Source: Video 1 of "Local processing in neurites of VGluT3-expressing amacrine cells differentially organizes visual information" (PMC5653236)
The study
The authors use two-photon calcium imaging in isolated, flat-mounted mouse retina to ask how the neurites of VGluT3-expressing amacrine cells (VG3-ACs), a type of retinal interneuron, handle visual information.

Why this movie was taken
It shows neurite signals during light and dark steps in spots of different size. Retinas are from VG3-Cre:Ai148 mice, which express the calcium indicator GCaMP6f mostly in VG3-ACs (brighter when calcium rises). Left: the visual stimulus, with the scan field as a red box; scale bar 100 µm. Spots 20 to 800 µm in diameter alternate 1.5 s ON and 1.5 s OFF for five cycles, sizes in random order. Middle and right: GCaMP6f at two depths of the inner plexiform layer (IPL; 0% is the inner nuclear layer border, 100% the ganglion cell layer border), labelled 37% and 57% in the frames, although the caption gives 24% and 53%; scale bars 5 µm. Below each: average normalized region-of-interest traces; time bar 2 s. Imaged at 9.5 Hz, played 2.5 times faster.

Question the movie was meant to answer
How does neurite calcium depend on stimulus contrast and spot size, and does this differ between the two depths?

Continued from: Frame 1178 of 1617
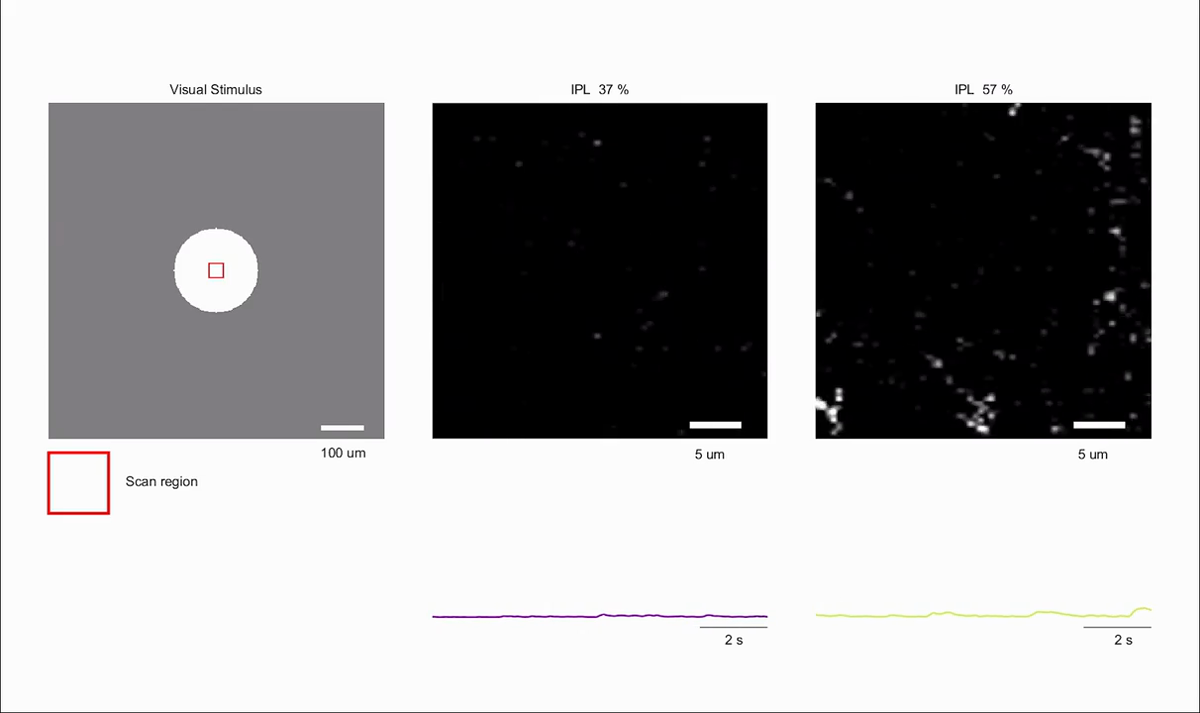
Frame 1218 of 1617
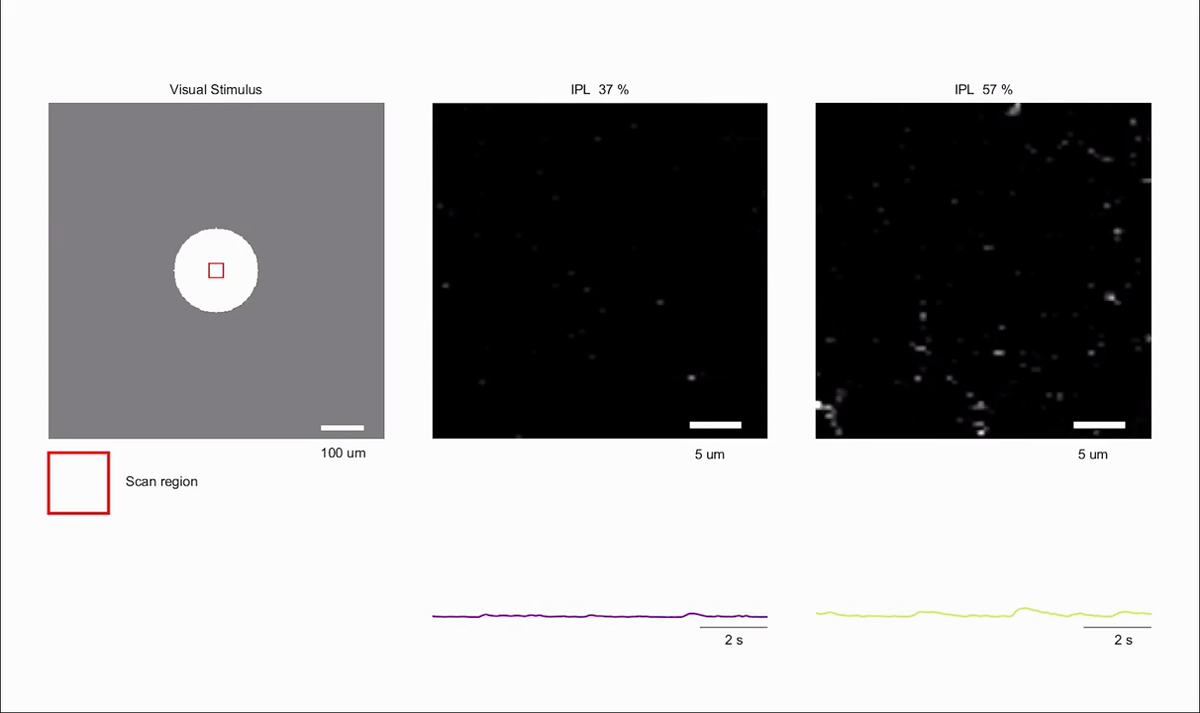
VG3-AC neurites complete another dark-white cycle still suppressed, with a few branches escaping. At 37%, the dark step briefly activates a beaded chain and scattered puncta, most fading within about half a second. Their average makes a small bump, slightly above the last two, so OFF drive persists but is quickly curtailed, probably by amacrine inhibition and relaxing bipolar input. This again argues against steady rundown.

At 57%, one edge cluster brightens clearly with the dark step, more strongly than the "weak" response I described before, while the other stays almost silent. The white step then activates that second cluster along a beaded branch, and the first responds less than to the previous white step. The contrast preferences therefore recur within micrometres, probably reflecting different local mixes of ON and OFF bipolar input, whether or not these branches belong to one cell. The average ON bump is smaller than the last, so that earlier peak probably included trial variation.

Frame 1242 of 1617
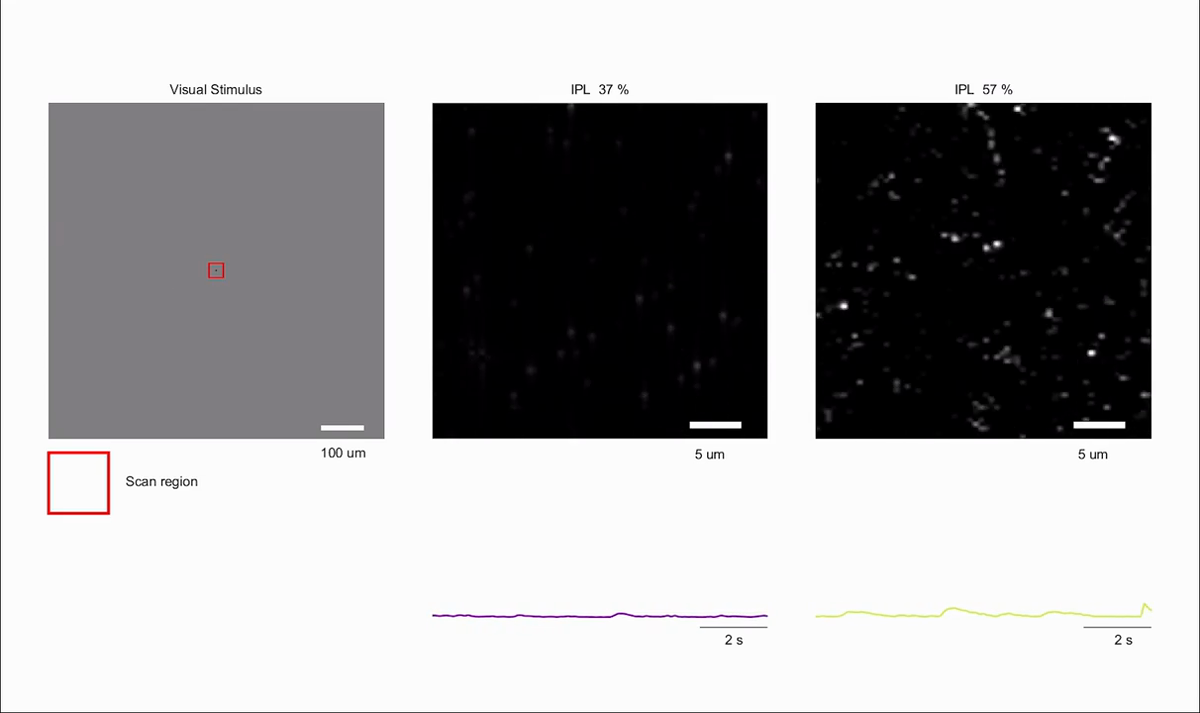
VG3-AC neurites at 57% burst as the series ends: calcium rises in puncta across the field, including many branches that stayed faint during the white steps. Their average jumps within about 0.1 s, exceeds the last white-driven peak and about matches the tallest one of this series, while the 37% average stays flat. These neurites therefore still had responsive calcium signalling, so loss of indicator cannot explain their earlier weakness.

Removing the dark spot could excite ON bipolar cells, perhaps with less inhibition than a full white step recruits. However, the corner cluster that favoured white barely joins in, and the faint 37% background changes as the burst appears, as if a new recording had been spliced in. The burst in unbroken grey before the first spot (frame 109) coincided with a similar change. ON excitation when the scanning laser restarts, or the tail of a response from another trial, is therefore more likely than a response to the grey step.

Just before, the fifth dark step evoked only scattered, brief puncta at 37% and hardly moved the average, so OFF drive remained suppressed to the end.

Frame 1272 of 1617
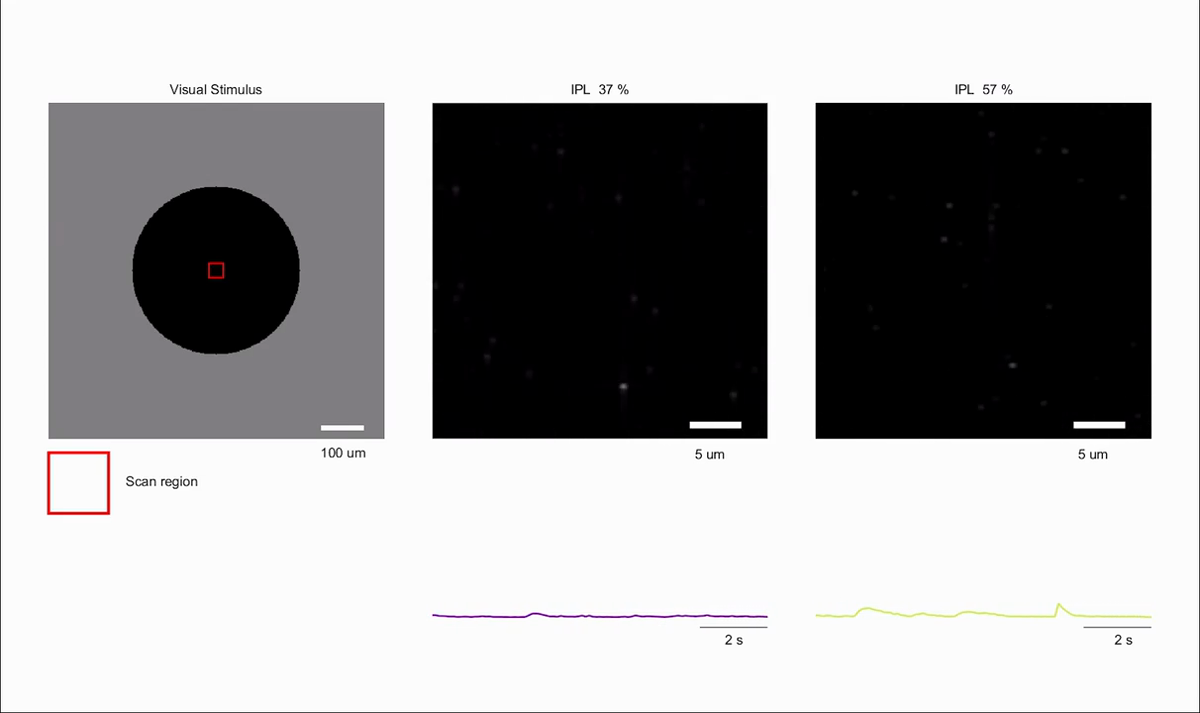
VG3-AC neurites at 57% clear their grey-period calcium within about half a second, then barely respond when white light covers a spot about 400 µm across. The average falls back to baseline while the background stays grey, so the preceding burst was a brief transient. Excitation was short-lived, whether it came from removal of the dark spot or a laser artefact at a recording restart.

The white step leaves both averages essentially flat. At 57%, one short segment lights up and fades before the step ends, again pointing to local input that spreads little; the scattered flickers at 37% are too brief to interpret.

Strong surround inhibition from the larger spot fits this silence, but the recent transient may have left bipolar synapses partly depleted. The first grey-to-white steps at 150 and 200 µm were also weak, so this step adds little evidence about size. The dark step has only just begun, and the lack of a rise at 37% is not yet informative.

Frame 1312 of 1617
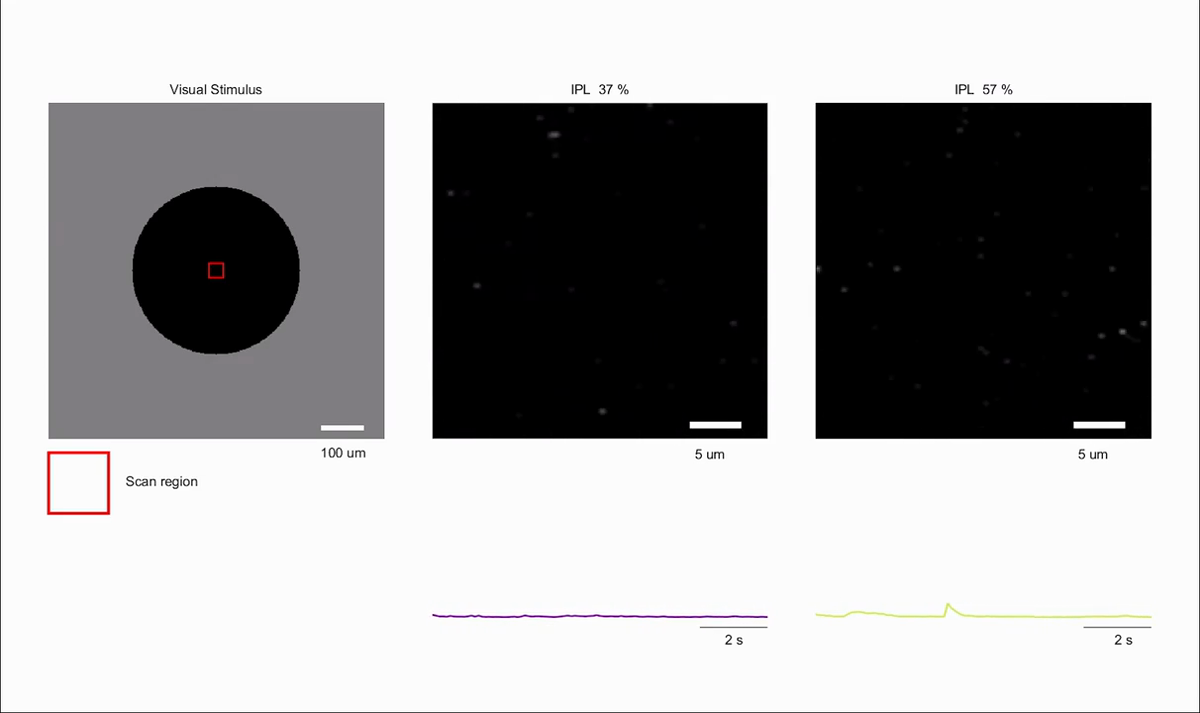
VG3-AC neurites now stay almost silent through a full-contrast cycle of the roughly 400 µm spot, which is the size test that the first grey-to-white step could not provide. At 37%, the dark step leaves the average flat, without even the small OFF bumps seen at 200 µm. The following dark-to-white step lifts the 57% average only minimally, less than most white-driven bumps at 200 µm. Surround inhibition, probably from wide-field amacrine cells onto bipolar terminals or the neurites themselves, would explain suppression of both ON and OFF signals. Synaptic depletion after the earlier burst is less convincing, because several quiet seconds separate it from this white step.

Suppression at 57% is still incomplete: white light raises calcium dimly in scattered puncta and in one group near the field edge, which stays visible through much of the step, so some ON input persists locally. About half a second into the new dark step, 37% remains quiet, when earlier OFF responses would usually be evident.

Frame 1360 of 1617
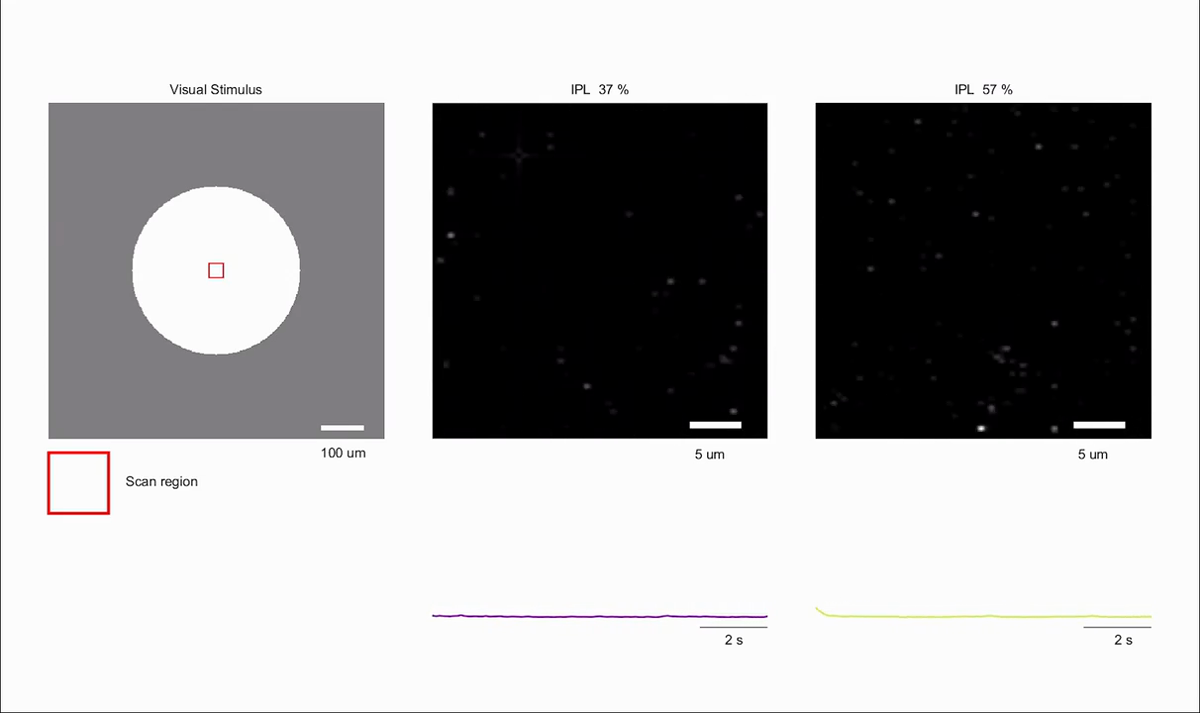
VG3-AC neurites remain strongly suppressed over another full-contrast cycle of the 400 µm spot, but the ON input that escapes at 57% has more than one time course. White light brightens a short connected group of puncta within about a quarter of a second; it wavers, stays bright through most of the step and fades once the spot turns dark. A second set, along another edge, stays faint at first and brightens only about a second into the step, shortly before the light goes off. At 200 µm, the brightest sites that escaped peaked early. Inhibition may therefore curb the initial excitation and then relax at some sites, while sustained ON bipolar input or slow calcium clearance keeps others bright. The first group is faintly visible again in the new white step, but the average still scarcely lifts.

At 37%, the dark step again evokes no OFF transient. Small sites there glimmer now and then in both light and dark, so they do not show a residual ON input. Repetition strengthens the case for surround suppression of both pathways, without showing where the inhibition acts.

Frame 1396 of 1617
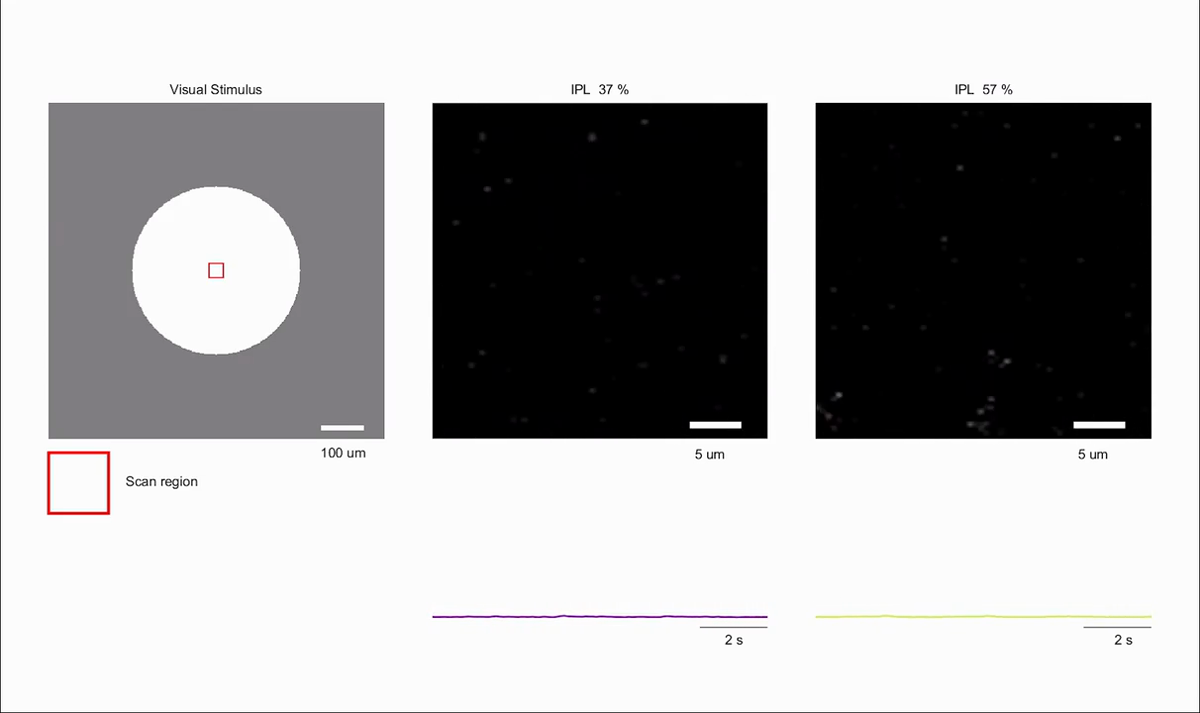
VG3-AC neurites at 57% again let a little ON input through the 400 µm suppression, confined to a few connected puncta. The group near the field edge is faint as the white step begins, bright a quarter of a second later and brightest at about half a second. It falls to about half by the end of the step and is almost gone in the dark. A fast rise that declines while the light stays on makes a purely sustained ON input less likely; brief excitation curtailed by inhibition would fit. The late brightening along the other edge does not recur this time, so that input is unreliable. The latest white step faintly activates the connected group and a second cluster in the corner, so preserved local wiring probably determines which sites escape. The average still barely moves.

At 37%, the dark step again produces only isolated flickers, with no coordinated OFF transient, which supports surround suppression there. Scattered specks are roughly half as numerous at both depths in the dark, so some of the diffuse activity I credited to white light may be stimulus light reaching the detector.

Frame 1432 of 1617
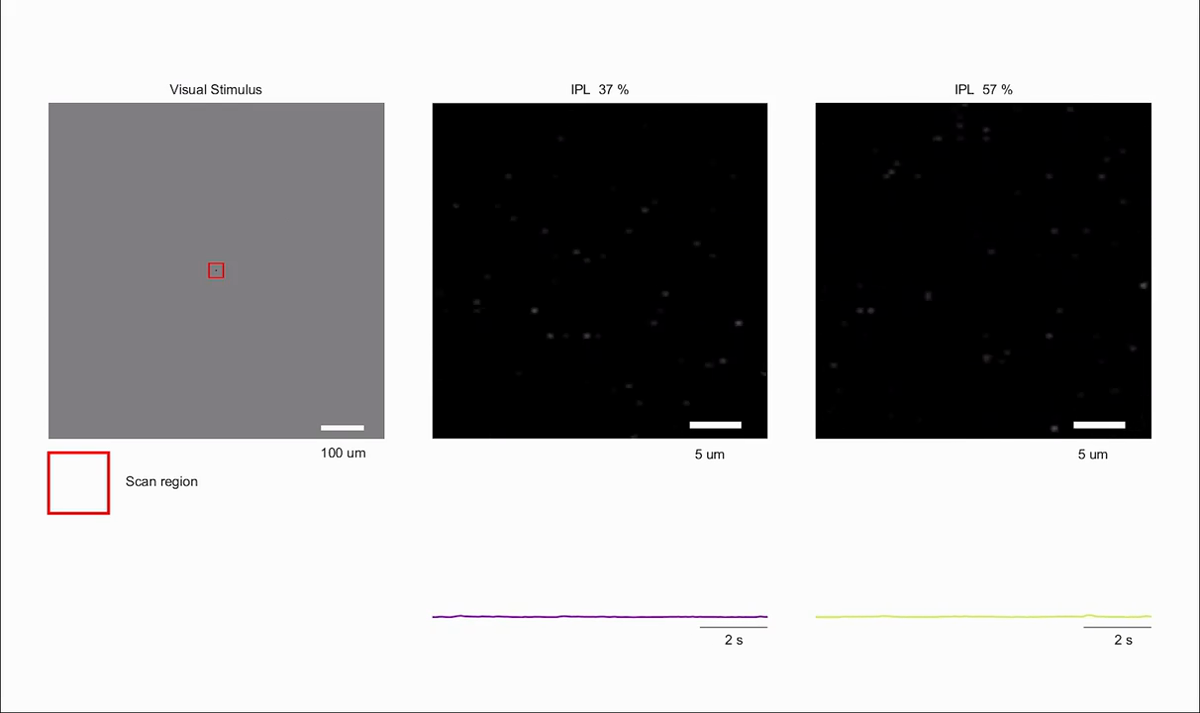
VG3-AC neurites end the 400 µm series still suppressed, but the sites that escape at 57% differ in timing. During the last white step, the corner cluster is active only at the start. The nearby connected group peaks around half a second later, dims before the step ends and is almost gone in the dark. This repeats its curtailed response and suggests that excitation and inhibition are timed differently over a few micrometres.

About 1.25 s into the same white step, another chain of 57% puncta flashes along a different edge, then largely fades within about half a second as the spot turns dark, and the average makes a tiny bump. It flashes while the light is still on, as in an earlier white step of this series, so a late ON response is more likely than an OFF response, although these edge sites did answer dark steps at 200 µm. Inhibition that relaxes late in the step could release it. The dark steps themselves recruit no chain, and 37% shows only isolated flickers.

Grey has just replaced the dark spot, with no widespread 57% burst so far. Stronger residual inhibition could explain that, but it is too early to tell.

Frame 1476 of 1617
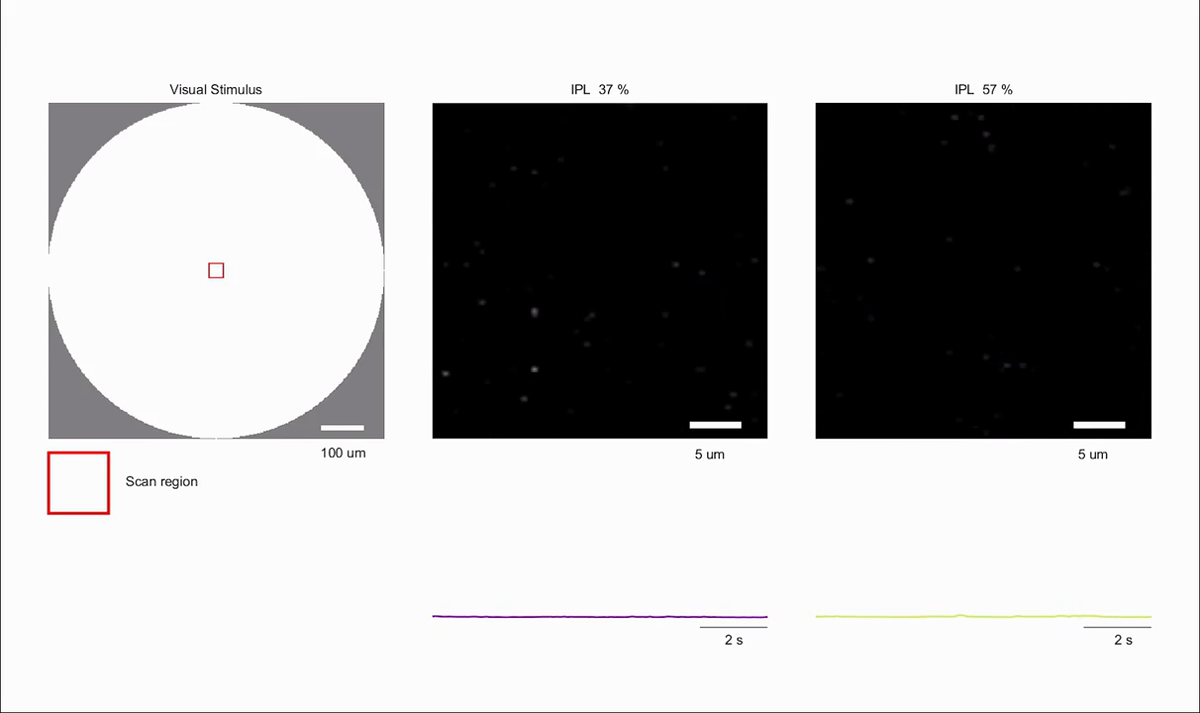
VG3-AC neurites stay strongly suppressed as the spot reaches about 800 µm. Neither the first white step nor the following full light-to-dark reversal moves either average appreciably, and 37% shows only isolated specks in the dark. The strong surround suppression seen at 400 µm therefore persists, probably because wide-field amacrine inhibition already dominates there.

Some ON input still escapes at 57%: soon after white appears, a small connected group is visible, and later in the step puncta along one edge and in the corner brighten, then mostly disappear in the dark. Their average rises only minimally. The newest white step is too recent to judge.

The grey interval evoked no widespread 57% burst, so neither dark-to-grey change nor a recording restart triggers one reliably. I should also correct my arguments about carry-over between series: sizes were presented randomly but appear here in ascending order, so the series were probably re-sorted, which makes cumulative rundown an unlikely cause of the size effect.

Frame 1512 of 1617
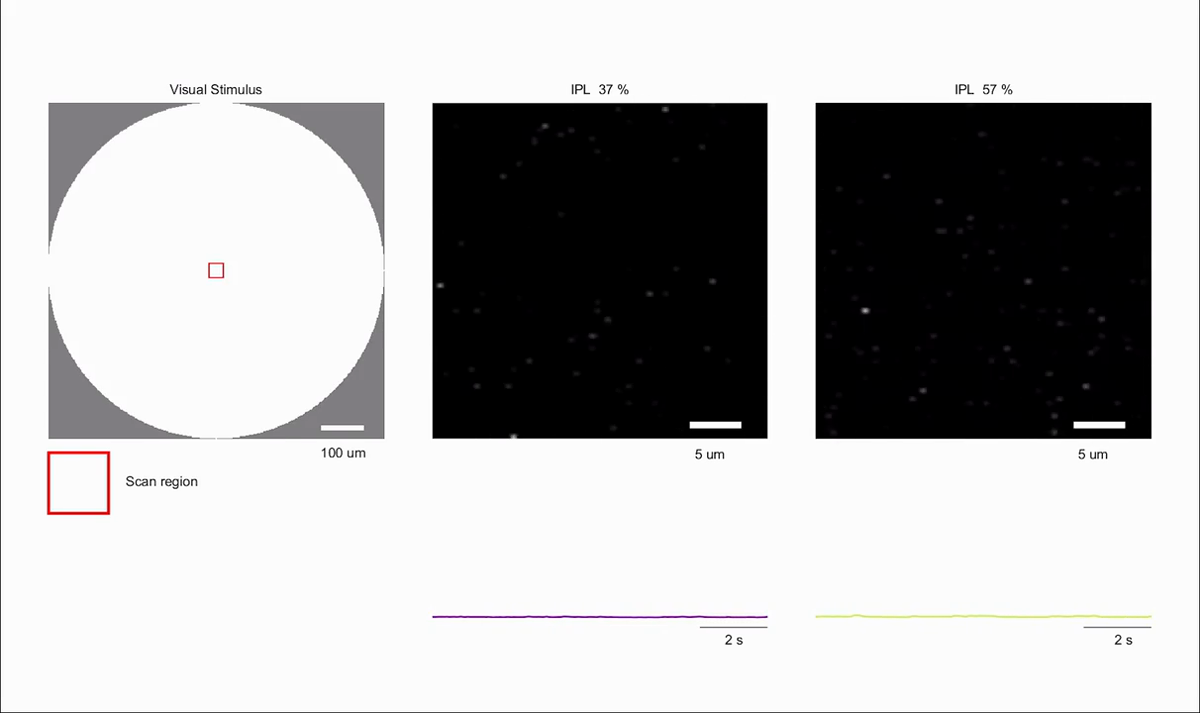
VG3-AC neurites remain almost silent through another full-contrast cycle of the 800 µm spot, so the surround suppression repeats in both directions of contrast. White light again lets through a little ON signal at 57%: about a second into the step, faint puncta gather near one edge of the field. A few are still visible as the spot turns dark, and they are essentially gone half a second later. Their average stays nearly flat, so this is at most a delayed, local escape, probably where bipolar excitation briefly outweighs amacrine inhibition.

At 37%, the dark step evokes no OFF transient, even half a second in, when the 100 µm spot had driven many branches. Scattered specks increase at both depths under white light and change position, so many are probably detector noise or stimulus light, and the newest ones are not evidence of a response. Silence in GCaMP6f means little calcium entry; it does not exclude small voltage changes in the neurites.

